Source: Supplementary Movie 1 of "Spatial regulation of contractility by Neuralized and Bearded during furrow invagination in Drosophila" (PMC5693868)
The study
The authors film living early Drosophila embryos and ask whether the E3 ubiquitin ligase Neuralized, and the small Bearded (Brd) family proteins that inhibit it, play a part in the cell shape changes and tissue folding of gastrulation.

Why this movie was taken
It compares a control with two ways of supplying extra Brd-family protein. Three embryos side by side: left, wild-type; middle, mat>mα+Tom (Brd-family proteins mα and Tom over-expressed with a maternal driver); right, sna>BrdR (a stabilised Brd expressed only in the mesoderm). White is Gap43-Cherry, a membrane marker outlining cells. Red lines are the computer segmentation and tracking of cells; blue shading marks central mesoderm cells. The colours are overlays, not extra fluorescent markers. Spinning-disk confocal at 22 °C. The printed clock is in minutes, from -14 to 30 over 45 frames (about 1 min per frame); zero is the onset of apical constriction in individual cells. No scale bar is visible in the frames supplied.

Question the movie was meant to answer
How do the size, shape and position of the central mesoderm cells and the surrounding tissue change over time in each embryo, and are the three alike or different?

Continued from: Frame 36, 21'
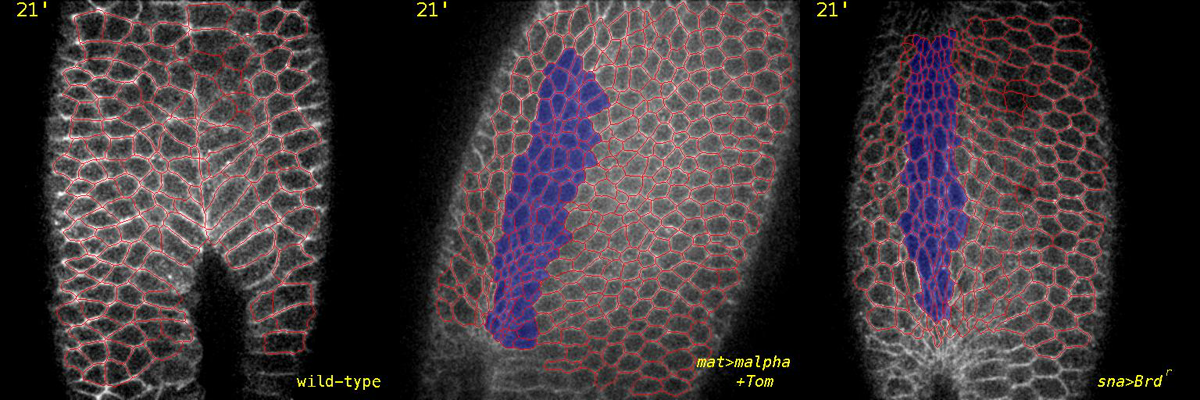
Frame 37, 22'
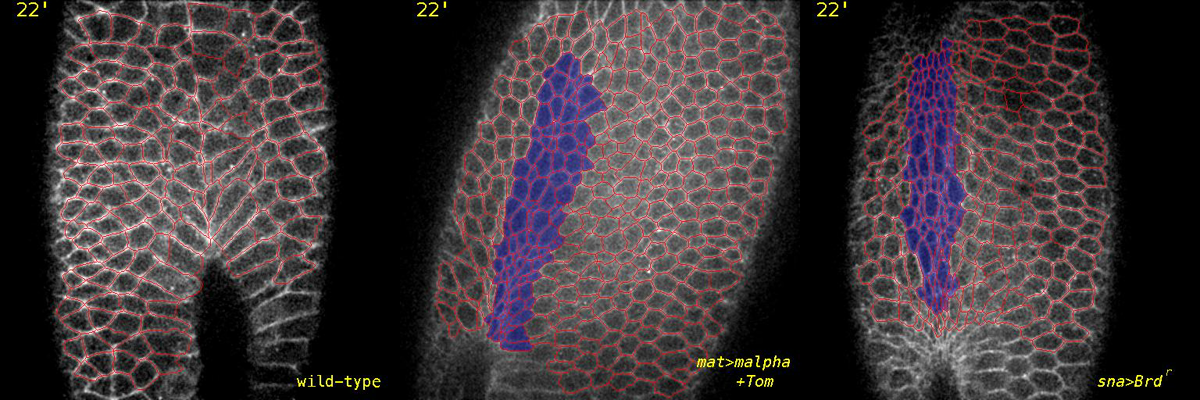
The wild-type ectoderm keeps flowing along the head-tail axis while its sealed midline neither zips nor yields. Seam edge and lip cells shift toward the open end by similar distances, whereas cells farther up the flank lag, so the chevron stays steep. The long, wedge-shaped cells converging on the seam show that the tissue is still sheared and stretched. On one lower flank, cells have dropped out of tracking, but Gap43-Cherry still outlines them as long cells reaching the lip, so they have not been internalized. Early germband extension remains the likely driver.

The stabilised-Brd band narrows and shortens again. Its tapered end moves toward mid-band at the same pace as its own tissue and as the dark pit, so no cells need be lost there, while a few cells drop out of tracking at the far end. The mesoderm is therefore compacting along its axis rather than being swallowed at the pit. The mα+Tom band also narrows by a few percent, most at its lower end, and its cells are now a mixture of small and broad. Neither mesoderm sinks along the midline.

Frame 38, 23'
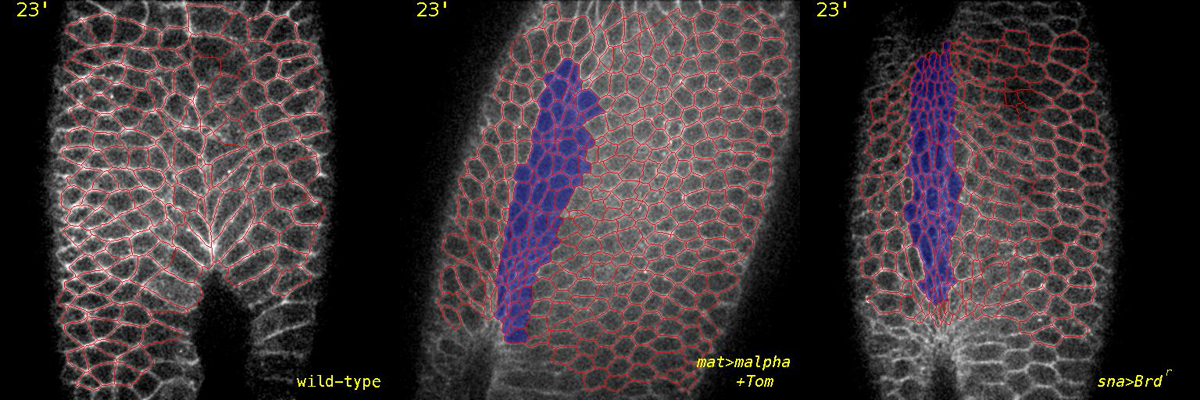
The wild-type ectoderm keeps flowing toward the open end, but the seam may now be zipping a little. Seam-edge and lip cells shift together while cells higher on the flank move less, preserving the chevron. The opening's tip moves slightly farther than its lip cells, and a pair of cells bordering it now seems to meet across the midline. The gain is less than a cell length in one frame, so new adhesion is only a tentative reading.

The mα+Tom band tapers at its lower end as one or two marginal cells leave tracking beside a sharper dark slit with converging membranes. These cells are probably being drawn into or tilted by the local fold. The rest of the band narrows too, to about half its original mid-width, and more apices are now lengthened along the axis, although some near the far end stay broad. The stabilised-Brd band narrows along its length, and its tapered end again moves toward mid-band together with the surrounding tissue and the pit. Neither mesoderm furrows along the midline, so contraction is spreading through both bands without yet bending them.

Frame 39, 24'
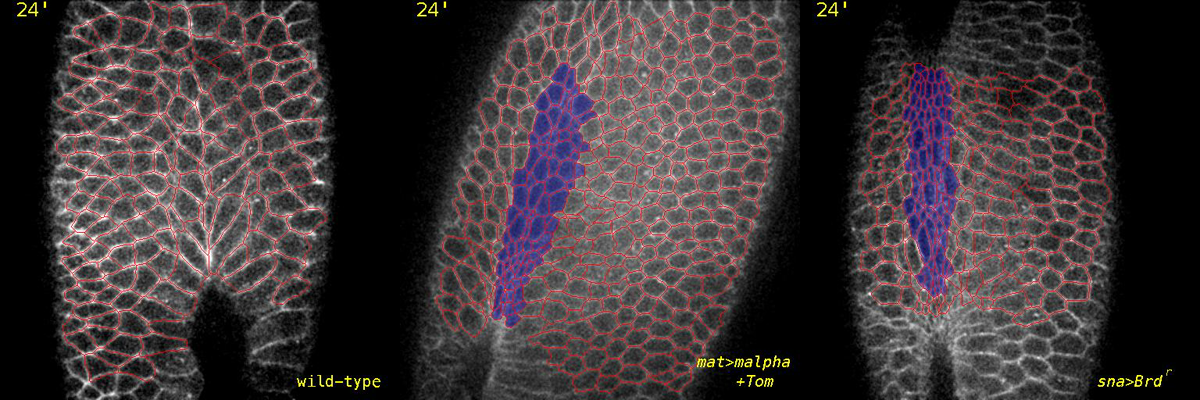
Both Brd-family mesoderms shrink by roughly a seventh of their surface area in this minute, while the wild-type ectoderm keeps flowing. In the mα+Tom embryo, the band's lower end retreats as its last few cells leave tracking and a dark slit reaches closer to them, while its far end moves down with its own tissue. In the stabilised-Brd embryo, the tapered end and its slit move together toward mid-band with the tissue. At its far end, several rows leave tracking beside a clearer dark notch, although the tissue there hardly moves.

Both slits run roughly in line with the mesoderm, so they may be partial ventral furrows just outside the tracked cells rather than unrelated folds. Cells at the mα+Tom slit and the stabilised-Brd notch are probably tilting in, though focus loss also shortens the bands. Small apices are now common in both bands, with some broader ones remaining in mα+Tom, but neither band sinks along its length.

In the wild type, higher flank cells lag and the seam edge again moves slightly farther than the lip cells. Slight zipping remains possible, but axial flow, probably germband extension, dominates.

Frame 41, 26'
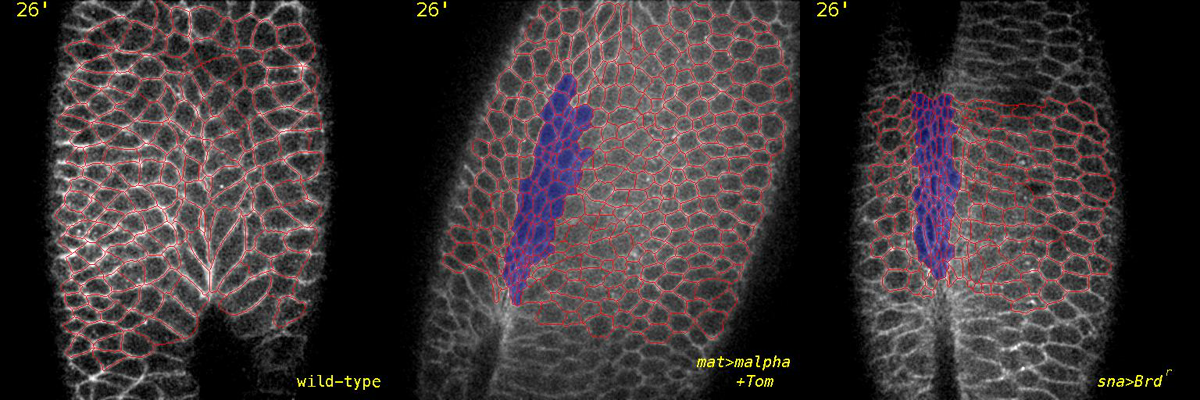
In the mα+Tom embryo, folding at one end of the mesoderm seems to advance into the tracked band. The slit and its converging membranes move toward the band and end cells leave tracking, although the tissue there is nearly still, so the cells are probably tilting into the fold. The band's far end moves the opposite way with its own tissue, so whole-embryo drift cannot explain both. More flanking cells stretch toward the slit.

In the stabilised-Brd embryo, tissue beside the slit still moves toward mid-band, and the tapered end simply moves with it, so the fold is being carried along rather than invading the band. At the opposite end, the notch follows the band closely as cells drop out there. This strengthens the idea of partial furrows beyond the band, although tracking loss also shortens it. Both bands lose about a quarter of their surface area in these two minutes, narrowing as well as shortening, and some broader apices persist in mα+Tom. Neither band folds along its length.

In the wild type, seam edge and lip cells move together. The opening's tip sharpens as its lips approach, so slight zipping is possible, but no further contact is clear.

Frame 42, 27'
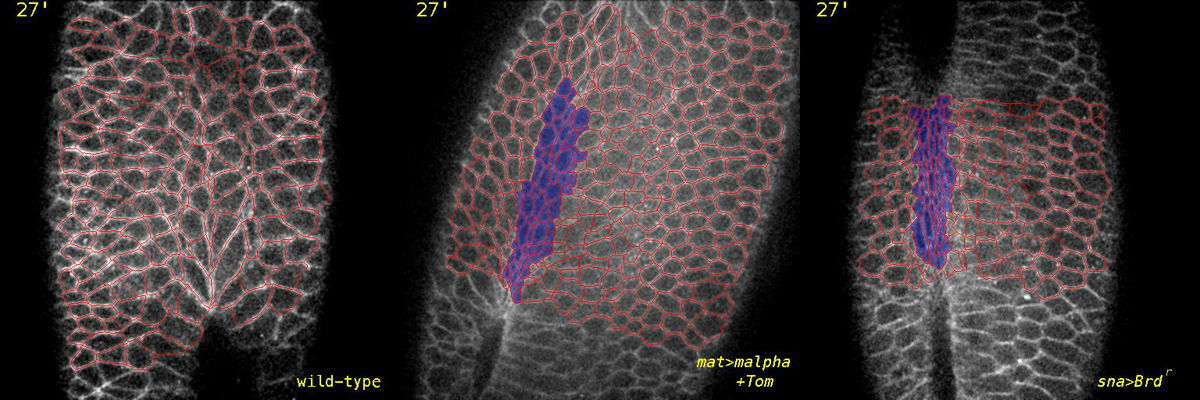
The wild-type ectoderm keeps flowing toward the open end at about the pace of the preceding minutes. Displacement is graded: the seam's edge travels farther than the cells higher beside the seam, so the wedge-shaped cells between them lengthen along the axis. That pattern fits axial shear, probably from germband extension. Lip cells on both sides keep pace with the edge, so the seam gains little or nothing, and no new cell pair clearly meets.

The stabilised-Brd band shortens again at its tapered end, which moves toward mid-band with its own tissue, while its other end holds near the notch. It also narrows slightly, and its apices stay narrow and long. Flanking cells still converge on the slit, whose tip hardly advances in this minute, so few cells need be entering the fold there. The mα+Tom band also narrows by nearly a tenth and loses a little length, with some broader apices persisting mid-band. Neither mesoderm folds along its tracked length.

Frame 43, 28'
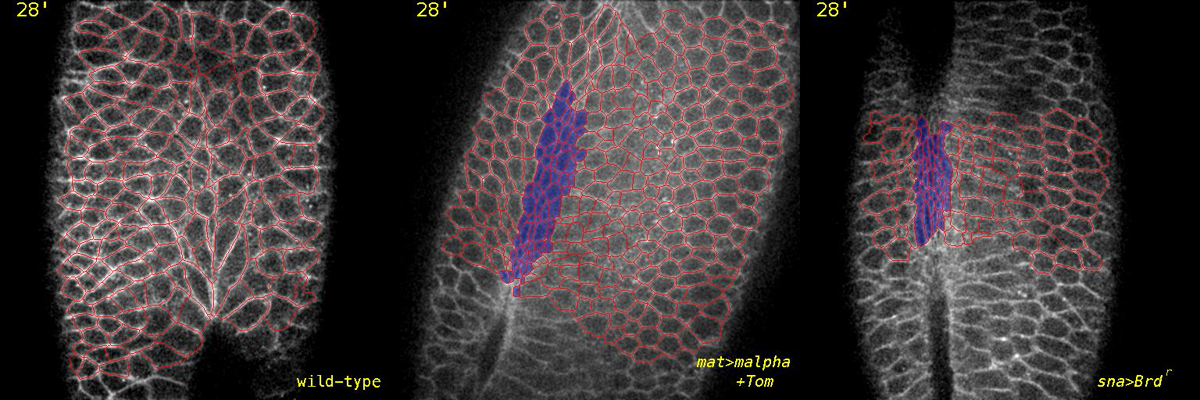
Folding in the stabilised-Brd embryo now closes in on the tracked mesoderm from both ends, in its largest single-minute change so far. The band loses roughly a quarter of its length as the slit and the opposite notch both move toward it, so drift cannot explain this. At the notch end, central cells leave tracking while marginal cells persist on each side, and streaked membranes replace lost cells at both ends. This resembles the wild type's central-first order, suggesting that end cells tilt into late, partial furrows, though tracking loss exaggerates the shortening. Ectoderm cells beside the slit stretch farther toward the midline, as expected under inward pull. The remaining apices stay narrow and at the surface, so delayed folding that spreads from neighbouring regions now looks more likely than outright failure.

The mα+Tom slit also advances slightly as end cells drop out, but mid-band apices remain broader. Wild-type ectoderm keeps flowing axially, its chevron intact and without clear zipping.

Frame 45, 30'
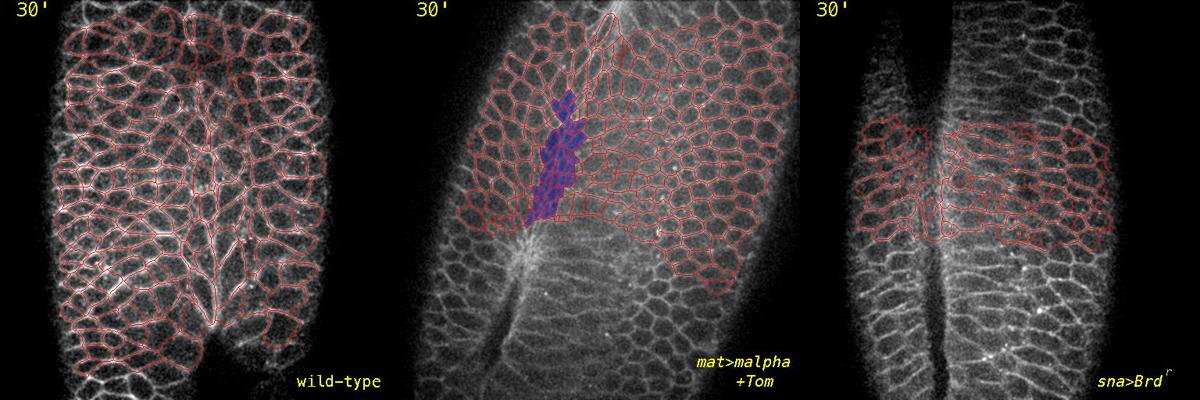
The stabilised-Brd mesoderm finally leaves the surface, about 20 minutes after the wild type. At 29 min only a few marginal cells remain tracked on each side of a strip of crowded membranes. By 30 min none remain, and a membrane-dense crease joins the slit to the opposite notch. The slit now advances faster than the surrounding tissue moves, central cells again go first, and flanking cells stretch toward the midline, so this is probably real internalization rather than tracking loss or drift. Brd in the mesoderm therefore delays and weakens folding without abolishing it, perhaps because residual contractility builds slowly or the neighbouring folds help pull the tissue in.

The mα+Tom band loses roughly a third of its length as membranes converge in a rosette ahead of the slit and end cells disappear. Flanking cells there elongate strongly, but a narrow patch about a third of the band's original length is still at the surface, consistent with a stronger block, though these are single embryos.

The wild-type ectoderm's axial flow slows. The seam's edge moves only about half a cell in two minutes, while lower flank cells still move nearly a cell. Its seam and chevron persist.

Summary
Prospective mesoderm cells fold inward by constricting their apices. From other work, apical actomyosin supplies the force and adherens junctions transmit it. Before 0 min, all three embryos keep similar, unconstricted epithelia.

In the wild type, apices shrink from 0–1 min, starting near one end. A groove opens by 6 min, and the tracked mesoderm is gone from the surface by 10 min, with marginal cells last. Ectoderm cells stretch toward the midline, seal over about half the view by 16 min, then flow along the axis until the flow slows at 28–30 min.

Stabilised-Brd cells lengthen along the axis by 3 min, almost as in the wild type, but with little loss of apical area. Their band then narrows steadily and unevenly, to about two thirds of its mid-width at 10 min and under half at 20 min. It also shortens as its ends approach each other, and it folds inward at 28–30 min.

The mα+Tom mesoderm is nearly full width at 10 min. Scattered cells then shrink among broad neighbours, and mid-width falls to about two thirds by 20 min and half by 23 min. A narrow patch, about a tenth of the original area, remains at the surface at 30 min.

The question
The three embryos start alike, then differ strongly in timing and coordination. Wild-type mesoderm constricts, lengthens along the axis and disappears by 10 min (3, 8 and 10 min frames), while its ectoderm stretches and closes over it. Stabilised-Brd mesoderm narrows and lengthens slowly, with small and large apices side by side, and disappears only at 30 min. The mα+Tom mesoderm narrows later still and is not fully internalized by 30 min (10, 18, 23 and 30 min frames).

The movie clearly shows delayed and uneven constriction and delayed folding in these embryos. It only partly answers how they compare: there is one embryo per genotype, two are rolled, and tracking loss exaggerates shrinkage. It shows neither myosin nor Neuralized activity, so the mechanism remains inferred.

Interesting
1. In both Brd-family embryos, folds lie beyond the ends of the surface mesoderm, yet the band's ends move toward its middle, not outward. In the stabilised-Brd embryo, the slit travels with the tissue until about 27 min and outruns it only at 27–30 min. Slow contraction of the mesoderm may draw the ends in, or outside tissue may push them. I am fairly sure of the pattern, not the cause. Laser cuts between fold and band, with myosin imaging, could separate these.

2. The mα+Tom tissue shears along the axis from about 10 min, clearly by 20 min, while its mesoderm is still at the surface. Germband extension may therefore not need completed internalization, as in twist mutants (PMC11081494). Confidence is moderate, because rolling contributes. Whole-embryo light-sheet imaging would correct for rolling and allow cell exchanges to be measured.

3. Wild-type ectoderm seals along half the midline while the other half reopens as a spindle, beside chevron-tilted cells (14–23 min). From 17 to 30 min the seam's edge travels about as far as the lip cells, so there is no net zipping. Axial shear or lateral tension may oppose adhesion there. The opening is clear, but its cause is uncertain. Depth-resolved E-cadherin imaging and laser cuts beside the seam's edge could test this.

